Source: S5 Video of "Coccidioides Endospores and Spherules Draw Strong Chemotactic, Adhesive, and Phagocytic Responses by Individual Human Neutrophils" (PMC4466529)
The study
The authors use micropipettes to bring single, initially quiescent human neutrophils together with single fungal particles (small endospores or large spherules) and record what the cells do, looking separately at chemotaxis, adhesion and phagocytosis.

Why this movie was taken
It belongs to the contact experiments with spherules, which are larger than a neutrophil; here more than one neutrophil (PMN in the printed label) is involved with one immature spherule. The spherule was inactivated with thimerosal. Contact experiments were generally done in buffer with 10% heat-treated autologous serum; this is not restated for this movie. Single-panel transmitted-light view, no fluorescent markers, 63× objective, room temperature. A glass micropipette enters from the right and holds or moves objects by gentle suction. Printed scale bar 10 µm. No clock is printed; the experiment lasted about 21 min and playback is about 150 times real speed (249 frames, so roughly 5 s per frame if evenly spaced).

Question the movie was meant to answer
How do neutrophils behave when they come into contact with an immature spherule?

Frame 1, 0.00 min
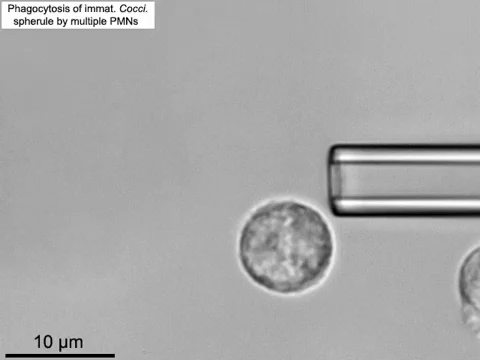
The system pairs human neutrophils with an immature *Coccidioides* spherule, the fungus's growing tissue form, whose wall encloses the cytoplasm that later divides into endospores. Thimerosal has killed the fungus, so any active movement should come from the neutrophils. A quiescent neutrophil is kept round by cortical tension, with spare membrane stored in surface folds. If serum has coated the wall with complement fragments or antibody, CR3 and Fcγ receptors can bind it and drive actin assembly, pushing a phagocytic cup around the target. A target larger than the cell demands far more membrane and cortical expansion, so the test is whether neutrophils adhere, spread and engulf it, and whether several share the task.

No contact is visible yet. The central body is a smooth, closed sphere about 8.5 µm across, with mottled contents and no pseudopod. That size and granularity fit a resting neutrophil, but a small immature spherule is possible; deformation would settle it, since a walled spherule should keep its shape. A second body, partly out of view, has an irregular, ruffled lower margin, so it is probably a neutrophil that is already active, perhaps against something unseen. The pipette, with an opening of roughly 3 µm, is empty and holds neither.

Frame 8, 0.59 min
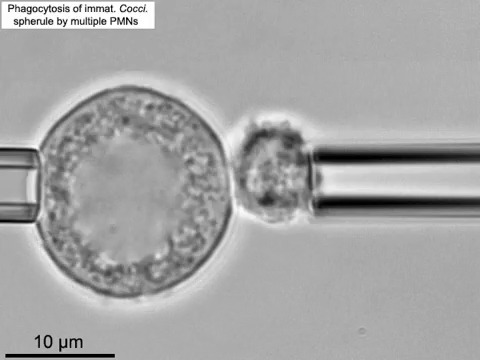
The neutrophil has been brought against its target, but contact so far is imposed by the pipettes, so adhesion is not yet shown. The spherule, about 18.4 by 19.1 µm and so slightly oval before any cell spreads on it, has a thin wall, a granular rim of cytoplasm and a clear centre, probably a large vacuole, as expected before endospores form. It is roughly twice the neutrophil's diameter, so the small round body seen earlier was most likely a neutrophil, not the spherule.

The neutrophil's free surface is already ruffled before touching, which suggests actin-driven protrusion. Complement fragments such as C5a released near the spherule could cause this, but so could handling, or this may be the other, already ruffled cell. Once brought together, the neutrophil stays nearly round and meets the wall at little more than a point, while the spherule holds its shape. A small tongue of the cell moves into its holding pipette, from about 0.6 to 1.5 µm, mostly after the two meet, showing a soft cortex yielding to suction and perhaps to pushing. No phagocytic cup has formed; the darker cell at the end partly reflects refocusing.

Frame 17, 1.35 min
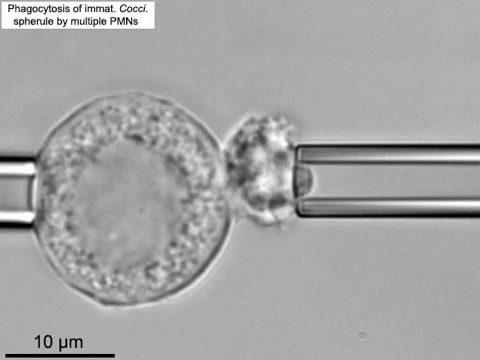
The neutrophil stays at the contact stage and has not begun to engulf the spherule. For about half a minute it barely changes, touching the wall over a small patch while its free surface keeps a fringe of fine ruffles. Only in the last step does it shorten along the pushing axis, from about 7 to 6 µm, and widen. Its holding pipette advances at the same time, so this is compression of a soft cell, not spreading.

The part drawn into the pipette stays a short, smooth cap, slightly longer after the push. A cap no longer than a hemisphere suggests cortical tension is balancing the suction without letting the cell flow in.

The neutrophil's receptors may already be engaging wall-bound ligands, since in other phagocytosis experiments a delay often separates first contact from visible protrusion. No lamella or cup advances along the wall, and adhesion remains untested while the pipette still holds the cell.

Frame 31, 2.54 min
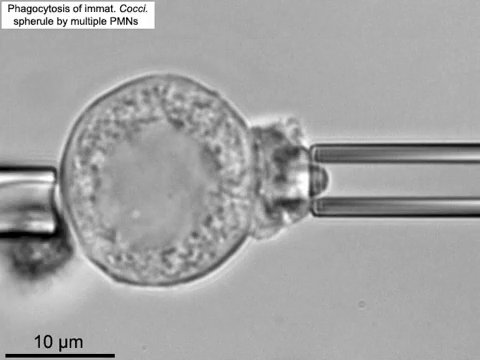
The neutrophil now adheres to the spherule and begins to spread on it. First the operator presses them together and drags the spherule about 2.5 µm sideways across the cell, rolling it about 7°, until 1.69 min. By 1.78 min the spherule's pipette has let go and a gap separates them, yet the spherule stays on the neutrophil, so adhesion, untested earlier, now has direct support. Over the next half minute the spherule swings back about 2.4 µm and turns about 9° while the released pipette does not follow sideways. Elastic recoil of the sheared cell could start this, but the spherule passes its original orientation and ends centred on the neutrophil, so the growing bond probably pulls it into line.

The contact widens from roughly 5 to 10 µm and the neutrophil's edges hug the wall on both sides. Its pipette barely moves after 1.78 min, so this later spreading is probably active, unlike the earlier compression. Receptor binding at the rim, perhaps to complement or antibody, likely drives actin outward, drawing membrane from surface folds. Only about a sixth of the spherule's outline is covered, an early, shallow cup at most.

An out-of-focus granular body at the freed pipette is probably a second neutrophil being brought in.

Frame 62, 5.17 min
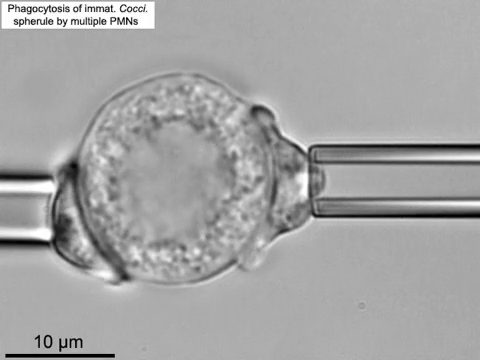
Two neutrophils are now spreading on the spherule from opposite sides. The first widens its contact from about 11 to 15 µm, quickly until 3.9 min and then more slowly. Its body flattens into a smooth cone as raised lamellae advance along the wall, now an unmistakable though still shallow phagocytic cup. The lost ruffles suggest that folded membrane is being used up, and the slowdown that cortical tension is rising. The spherule moves about 1.5 µm toward this cell, probably drawn in as it flattens.

The granular body is confirmed as a second neutrophil. It touches the wall by 2.96 min, slides into the gap beside a nearly stationary pipette, and spreads steadily into a 12 µm-wide crescent; this looks like active spreading rather than placement, although refocusing sharpens it.

Together they cover roughly half the visible outline. The spherule keeps its shape, and the two rims remain far apart, so engulfment is shared but incomplete.

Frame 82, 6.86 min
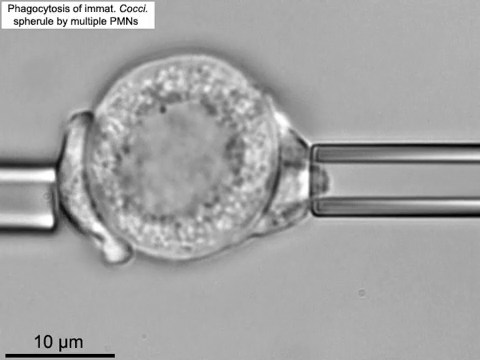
Both neutrophils keep wrapping the spherule, and the whole assembly pivots as they do. The spherule turns about 9° and its centre shifts about 2 µm sideways, as if hinged at the first neutrophil's pipette. The second pipette moves only about 0.9 µm the same way, so the second neutrophil, carried by the wall, slides about 3 µm across that pipette's mouth. Pulling by the cells probably contributes, though the pipette's own motion keeps this from being clean evidence.

Most of the second neutrophil's apparent climb is therefore the turning wall. Measured against the wall's own features, the cell thins into a sleeve and gains about 1 µm at each edge, its contact lengthening from about 12 to 14 µm. One edge advances as a blunt lip, while the other gathers into a knob behind a narrower neck. Actin assembly is probably pushing both edges; the knob may be a raised lamella that has not laid down on the wall, or a bleb.

The first neutrophil flattens only slightly, from roughly 3.3 to 3.1 µm between wall and pipette. Its raised lips smooth into tapered edges, one by about 6 min and the other later, when refocusing may contribute. This fits lamellae thinning onto the wall, although their true limits are now hard to see. Engulfment remains incomplete, with much of the wall bare.

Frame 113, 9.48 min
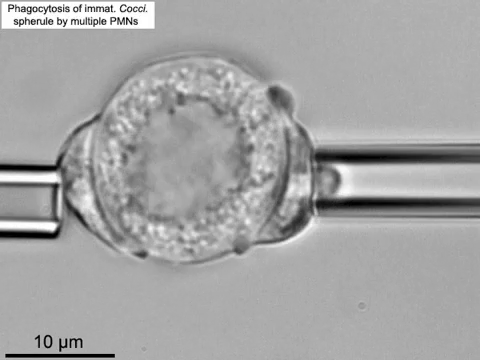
The second neutrophil keeps extending the edge that carries the knob. The knob swells until about 7.7 min, then lies down and thins onto the wall by 9.06 min. Its tip gains about 1 µm of wall, mostly before 8.2 min, and the rest converts a raised protrusion into closer-fitting lamella, which favours a lamella over a simple bleb. The opposite lip also flattens, with no net advance, while the cell body thickens into a smooth dome, probably as cortical tension pulls cytoplasm inward.

The first neutrophil flattens from about 3.1 to 2.6 µm, mostly by 7.8 min, and its cone rounds into fuller shoulders. Its tongue in the pipette lengthens from about 1.6 to 2.7 µm, from cortical softening, stronger suction or compression. Knobs mark both its rims at 9.48 min; one was emerging by 9.06 min, but refocusing sharpens them, so the earlier "tapered" edges may have hidden raised lips. These rims are still only about 14–15 µm apart: one lies about 1 µm farther along the wall than at 6.86 min, and the other shows no gain since it was last clear.

The spherule, now turning only about 3° more, remains undeformed, with bare wall between the two cups.

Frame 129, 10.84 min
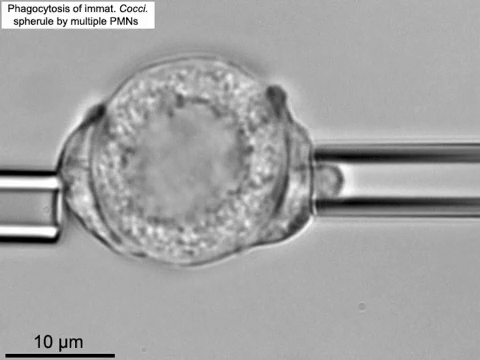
Both neutrophils are now remodelling their cup rims more than gaining ground, as expected when spare membrane runs low and cortical tension opposes further spreading. The first neutrophil's larger knob, blunt at 9.48 min, stretches into a flap by about 10.2 min, then narrows and settles closer to the wall. The cell behind it thins into a concave neck, so cytoplasm may be shifting between body and lamella. Its tongue in the pipette barely changes.

On the same flank of the spherule, the second neutrophil builds a new dense lip from about 10.4 min, and that edge creeps forward roughly 1 µm. Renewed actin assembly at the rim probably thickens it, so this cell has not exhausted its capacity to spread.

On the opposite flank, both cells' small knobs fade into tapered edges, mostly by 10.2 min. They may have flattened onto the wall, but focus could contribute because both fade together. The two cups remain well apart around an undeformed spherule, so neither cell is near closing over it.

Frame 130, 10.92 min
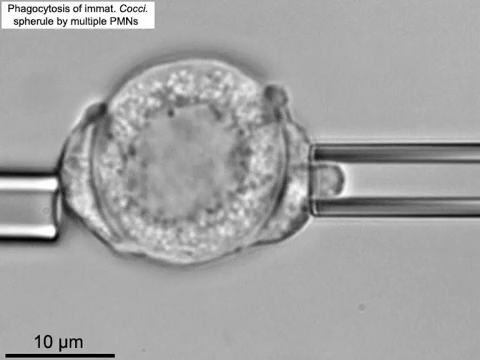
Neither neutrophil measurably advances its cup in these five seconds. Most of the difference is a focus shift, since the pipette walls, the spherule's granules and both cells change sharpness together.

The new plane does clarify the rims. The first neutrophil's flap now looks like a rounded knob on a short neck, so its apparent settling toward the wall by 10.84 min may have been partly a focus effect. The second neutrophil's dense lip on the same flank is also still raised. On the opposite flank both edges stay tapered and no knobs reappear, which modestly favours real flattening there, though one extra plane cannot settle it.

The first neutrophil's tongue in the pipette looks slightly longer, near 3 µm, but much of the gain comes from where the pipette mouth now appears, so it is not evidence of cortical softening. Bare wall still separates the two cups, and the spherule remains undeformed.

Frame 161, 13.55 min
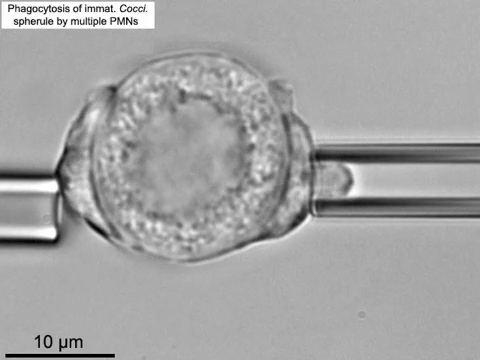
The second neutrophil still advances on its more active flank, while the first mainly remodels. The second cell's dense lip creeps about 1 µm farther along the wall, mostly by about 11.8 min. It then broadens as the flank behind it fills from a thin sleeve into a fuller shoulder. Probably actin assembly extends the rim first and cytoplasm follows. Its opposite edge stays tapered, with no clear advance.

The first neutrophil's knob settles toward the wall by 11.77 min, then flares again into a ragged flap by 12.19 min and remains raised. Its rim is active but has not established lasting close contact there. Focus accounts for some of its later fading. The cell's tongue lengthens gradually, from about 3 to 3.7 µm, with the pipette mouth almost fixed. This is real inflow, from cortical softening, stronger suction or redistribution of cytoplasm.

The undeformed spherule still has broad bare wall between the cups, so the neutrophils have not enclosed it between them.

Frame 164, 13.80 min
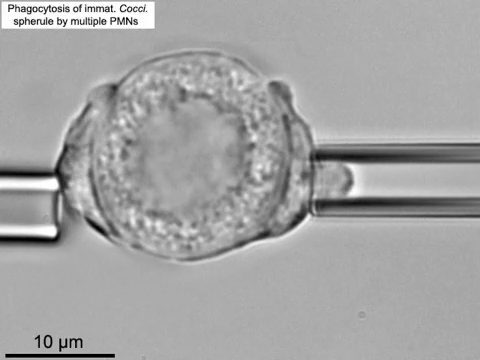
The first neutrophil reworks its raised rim again, while the second holds its ground. The first cell's ragged flap gathers within about 15 s into a compact, dense, rounded lip lying closer to the wall, mostly by 13.72 min. The spherule's outline and granules change sharpness much less, so focus alone is unlikely to explain this. Probably the flap's loose membrane folds retract or are pulled together as actin reorganises, perhaps because it lacked firm receptor contact. Its tip gains little or no ground along the wall, so this is another cycle of protrusion and consolidation; only later frames can show whether the lip now adheres.

The second neutrophil keeps its full shoulder and blunt lip on the same flank and its tapered edge opposite, with no advance beyond slight drift shared with its pipette. The first cell's tongue also stays near 3.7 µm, so its inflow has paused. The cups remain well separated.

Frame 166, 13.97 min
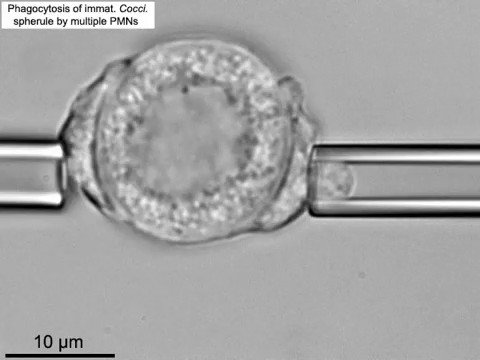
Both neutrophils hold the spherule firmly, and the handling now tests that grip. The second neutrophil's pipette shifts about 0.7 µm one way, then about 3.7 µm back the other way by 13.97 min, while the first's pipette stays put. The spherule's centre follows by a little under half each time. The wall's granules turn by about 1.4° and then nearly 10° the other way, and the rims of both cups turn with them. This fits the undeformed spherule rolling as a solid body with its cells attached, rather than rims crawling. No gap opens at either cup, so adhesion withstands the shear, probably through many receptor bonds backed by cortical actin.

The first neutrophil's flank between lip and pipette now looks wrinkled, perhaps membrane slackened by the turn, though refocusing contributes. Its lip is again a rounded knob on a neck, which weakens the earlier reading that it had consolidated near the wall. Its tongue stays near 4 µm. The cups remain far apart, with no clear gain.

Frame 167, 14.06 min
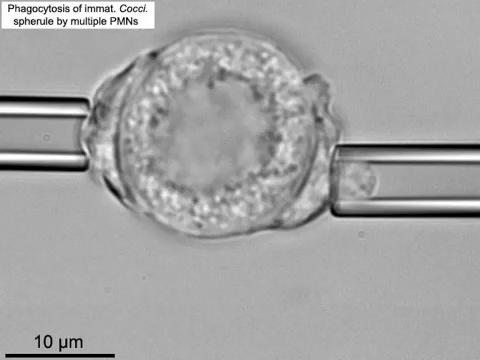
The grip between both neutrophils and the spherule holds while the weaker link, the second neutrophil's hold on its pipette, slips and is reset. Relative to the first pipette, the second moves about 3.5 µm farther in the same direction as before, but the spherule's centre follows by only about 0.5 µm, and its granules and the cup rims turn together by only about 2°, adding slightly to the earlier roll. The pipette therefore slides across the neutrophil's back, while the cell stays bound to the wall with no gap.

Now recentred, the pipette mouth draws in a shallow cap about 0.5 µm deep, probably soft cortex yielding to suction; this is deformation by handling, not protrusion by the cell. The first neutrophil's knob and flank look more ragged, perhaps slack folds or active ruffles, though focus may contribute. Its tongue stays near 4 µm. A further 2 µm shift shared by everything is mechanical. Neither cup gains wall in these five seconds.

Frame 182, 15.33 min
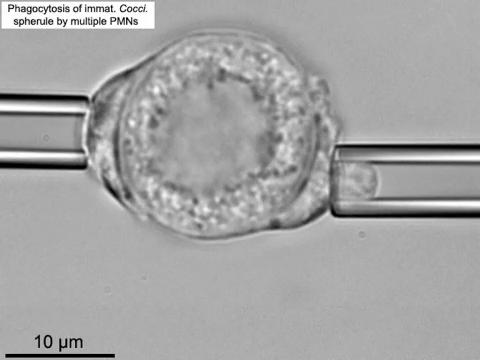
The second neutrophil remodels its cup edge while its rear cortex yields and then snaps back. On its more active flank, the dense lip present at 14.06 min thins by about 14.7 min into a smooth, tapered edge, and the flank behind it straightens into a full slope onto the wall. The spherule's granules stay similarly sharp, so this is probably a raised lamella settling into closer contact; any gain along the wall is too small to measure with the tip this thin.

Its cap in the pipette creeps deeper for a full minute, from roughly 0.6 to 1.2 µm by 15.08 min, then flattens within a single five-second step by 15.16 min. So abrupt an end to a steady creep, with the pipette and both rims in place, points to the operator reducing suction more than to a rise in cortical tension, though pressure is not recorded.

The first neutrophil's raised knob rounds up, then breaks into a low, ragged fringe after 14.9 min, another turn of its unstable rim. A small dense spot appears at its opposite edge, perhaps fresh actin or a fold. Its tongue stays near 4 µm. Bare wall remains between the cups.

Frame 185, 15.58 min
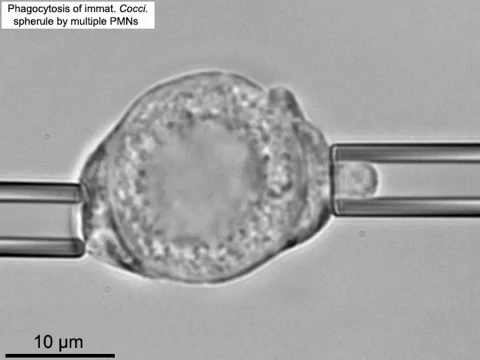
Both neutrophils now act as firm couplings between pipette and spherule, because the operator rolls the whole assembly by about 19° and nothing lets go. The second neutrophil's pipette sweeps about 8 µm past the stationary first pipette, mostly between 15.41 and 15.50 min, and the spherule's centre follows by about 4 µm. The spherule's granules and both cups turn together, reversing most of the roll imposed since 13.80 min and more. The second neutrophil also keeps its hold on its pipette, unlike the slip at 14.06 min. Many receptor bonds, backed by cortical actin, probably carry this shear.

The first neutrophil's ragged fringe is darker but still uneven at 15.50 min and looks like a blunt, smooth knob only at 15.58 min. Focus changes in that last step, so actin-driven gathering is possible but the roll and the new plane may explain much of it. Its opposite flank stays smooth, and its tongue holds near 4 µm.

Neither cup measurably gains wall, since the rims' movement is explained by rotation. Bare wall remains between them, and the spherule keeps its shape.

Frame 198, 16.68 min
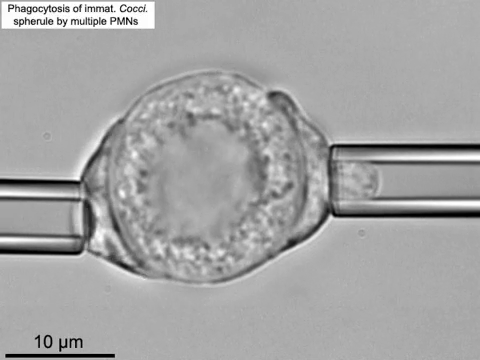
The first neutrophil gathers in its raised rim and lays it down, another turn of the cycle in which loosely attached membrane is reorganised, probably by actin. The blunt knob of 15.58 min leans over and becomes a narrow, dense lip close to the wall by about 16.1 min, then persists. Its bumpy flank smooths into a concave slope, as if slack folds were drawn taut. Refocusing sharpens both, but the knob's change of shape seems too large for focus alone. The tip gains no clear ground, and the tongue stays a little over 4 µm.

The second neutrophil holds its cup until its rear cortex dents inward by roughly 0.7 µm at the pipette mouth, between 16.51 and 16.68 min. Since the pipette barely moves, this is probably suction being reversed, perhaps to release the cell, rather than active contraction. The dent shows a soft rear cortex, while both rims stay attached. The spherule neither rolls nor deforms, and bare wall remains between the cups.

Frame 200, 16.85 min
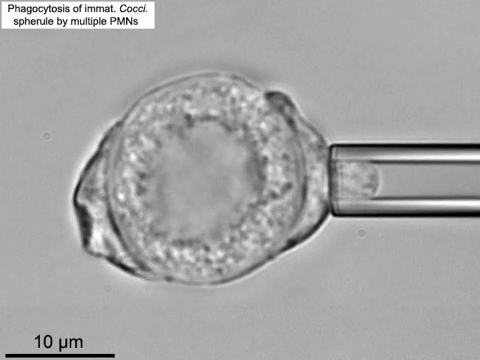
The second neutrophil is released from its pipette and stays bound to the spherule, so its cup holds without being pushed on. The pipette separates from most of the cell's rear by 16.77 min and is gone by 16.85 min. This supports the earlier guess that the dent came from reversed suction meant to free the cell. No membrane tether is visible, and both cup rims keep their places.

Once free, the rear extends outward by roughly 0.7 µm at one shoulder, probably as elastic cortex recoils or after a brief pull from the departing pipette. The dent remains as a flattened, dense patch between two corners. This incomplete recovery is probably slow because the cytoplasm is viscous and the cortex must remodel.

The first neutrophil now holds the spherule and its partner alone. The spherule barely moves, and that cell's tongue and cup hold steady, apart from a slightly fuller lip. Bare wall still separates the cups.

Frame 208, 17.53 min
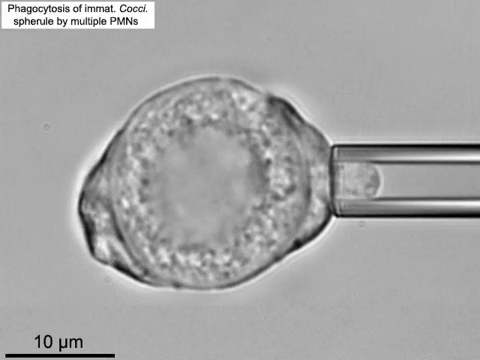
The second neutrophil recovers its shape after release while staying bound to the spherule. The dent left in its rear by the pipette fills slowly over about 40 s: the dense, flattened patch thins, the corners soften, and the back becomes a nearly smooth, slightly angular outline. This supports the earlier guess that recovery was slow. Cortical tension probably rounds the surface against viscous cytoplasm, perhaps helped by actin remodelling. Both edges of its cup stay on the wall, with no clear advance or retreat now that nothing pushes it.

The first neutrophil's raised lip lowers and thins into a smoother flap, mostly between 16.94 and 17.10 min. A focus shift occurs then too, so closer contact is only probable, and a dense spot at its opposite edge is equally uncertain. Its tongue holds near 4.5 µm. The spherule shifts sideways by about 0.5 µm on this single support without detaching or deforming, and bare wall still separates the cups.

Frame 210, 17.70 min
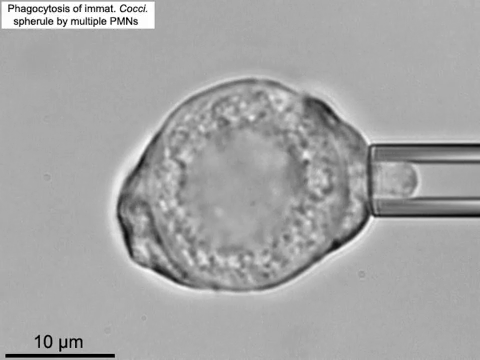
Neither neutrophil measurably advances or retreats over these ten seconds, and the three bodies travel as one unit. The first neutrophil's pipette retracts by about 3.4 µm, carrying the undeformed spherule and the freed second neutrophil by nearly the same distance, with no gap opening at either cup. Both bonds hold, but this is a weak test: at this average speed fluid drag should be far below a piconewton, much gentler than the earlier rolling. A sideways offset of about 0.15 µm and a turn of under 1° are probably slight pivoting on the first cell's soft body.

The second neutrophil's rear stays slightly angular, with one corner still distinct. Ten seconds is too short to tell whether recovery has slowed; over the previous 40 s the dent filled only gradually. A stiffened cortical patch or the pull of its own cup edges could be holding that corner. The first neutrophil's dense spot at its opposite edge persists, making a real fold or lamella more likely. Its tongue stays near 4.4 µm, and bare wall still separates the cups.

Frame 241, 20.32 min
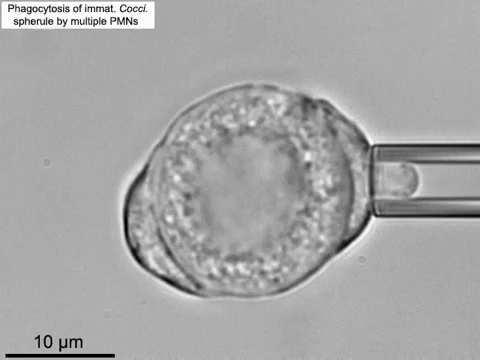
The second neutrophil finishes recovering its shape. Its remaining corner softens between about 18.1 and 19.0 min, and by 20.32 min the rear is a smooth dome. Recovery over minutes suggests slow cortical remodelling as well as tension rounding viscous cytoplasm.

As it rounds, the cell's shoulder fills out by about 0.5 µm on the flank that was a straight slope, and slims slightly on the opposite flank. Beyond the fuller shoulder a thin sheet still reaches the wall, so the outline now has a concave neck. A ragged, refractile fringe flickers on that sheet near 19.5 min, probably a brief ruffle. Cytoplasm has probably gathered into the body rather than filling the sheet, while the tip on the wall shows no measurable retreat. The opposite tip follows the spherule's turn of roughly 4°, so it gains no clear ground.

The first neutrophil's dense lip becomes a lower, bumpy flap, mostly after 19.5 min, though focus contributes. The spherule moves about 0.3 µm toward its pipette, perhaps through continued flattening; its tongue stays constant. Both neutrophils remain attached, but bare wall between them shows that engulfment has stalled.

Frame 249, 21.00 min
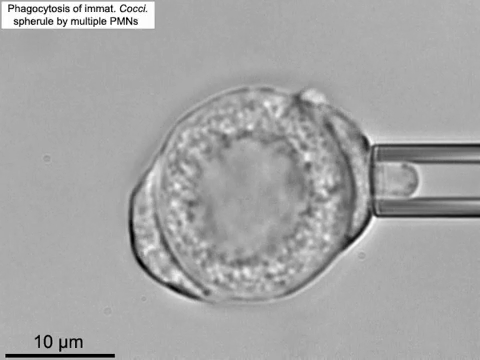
The second neutrophil flattens slightly onto the spherule instead of staying a fully rounded dome, so its cortex is still being remodelled. Relative to the wall its rear sinks by only about 0.2 µm, mostly after 20.6 min, while the shoulder above the concave neck fills by 0.2–0.4 µm and the outline there straightens into a fuller slope. Cytoplasm probably shifts toward that edge, perhaps helped by renewed actin-driven spreading, but the change is small and focus drifts in the last frames. Neither tip gains clear ground along the wall; both follow the spherule's turn of about 3°.

The first neutrophil raises a rounded, refractile bulge at its restless rim from about 20.8 min, and it is clearly larger at 21.00 min. Such rapid growth could mean a bleb or a new ruffle; refocusing probably exaggerates it. Its tongue is unchanged.

After 21 min, both neutrophils remain adherent and active, but neither has engulfed the undeformed spherule. Bare wall between their cups shows that the two together have not enclosed it.

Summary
A neutrophil engulfs a target when its receptors bind the surface, probably here serum-derived complement or antibody, and actin pushes a membrane cup outward against cortical tension. This thimerosal-killed spherule is about twice the cell's diameter.

The first neutrophil, initially only held or pressed against the wall (0.59–1.69 min), adhered by 1.78 min and spread. Its contact widened to about 15 µm by 5.17 min. A second neutrophil touched the opposite side by 2.96 min and wrapped it as a sleeve about 14 µm long by 6.86 min, gaining at both edges while the spherule turned beneath both cells. Net advance then became slow and local. One edge of the second cell gained about 2.5 µm more between 10.2 and 13.5 min and then stopped, while rims kept rising, folding and flattening. Limited membrane fits this: microridges may supply about 100% extra surface [PMC6471475], and caps this wide, if round, already need nearly twice a resting cell's apparent area.

Adhesion survived rolling of the assembly (13.97–15.58 min) and release of the second cell (16.85 min), whose dented rear rounded up by 20.32 min. At 21.00 min both cells remained attached, covering a little over half the visible outline.

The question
Both neutrophils bind the immature spherule firmly, flatten onto it and build cups from opposite sides, but together do not enclose it within 21 min. Adhesion and spreading are shown clearly (1.78–6.86 min; rolling at 15.58 min). Stalled engulfment shows when 6.86, 13.80 and 21.00 min are compared.

Overall the movie answers the question partly. It follows one killed spherule and two handled cells in a single plane, so very thin lamellae could be missed. It cannot show which receptors act, whether the cells secrete toxic products, whether they cooperate, or whether more neutrophils would finish the job. More time alone may not: in the authors' companion movie (S3) a single neutrophil on an immature spherule stayed frustrated over about 48 min. "Phagocytosis" in the label therefore describes an attempt here.

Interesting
1. The first neutrophil's tongue in the pipette stays near 1.4 µm until about 6.3 min, lengthens to 2.7 µm by 9.3 min and 3.8 µm by 13.80 min, then plateaus near 4.4 µm. A passive, liquid-like cell should keep flowing once its tongue exceeds a hemisphere, so tension may rise again, or suction may have changed. The lengthening is clear; its cause is unknown. Recording pressure, with membrane and actin labels, would test this.

2. The first neutrophil's rim cycles between knob, flap and lip on one flank, while its opposite edge stays quieter. Patchy ligand or cell polarity could explain it. I am moderately sure, given focus changes. Labelled C3b/IgG and actin, or a uniformly coated bead, would separate these.

3. The spherule turns steadily about 17° one way between 2.96 and 8.4 min, with its centre moving sideways farther than the second pipette does. The turning is clear. Uneven pulling by the two cups could drive it, but pipette drift may contribute. A second cell attached and then left free, or force-sensing pipettes, would decide.

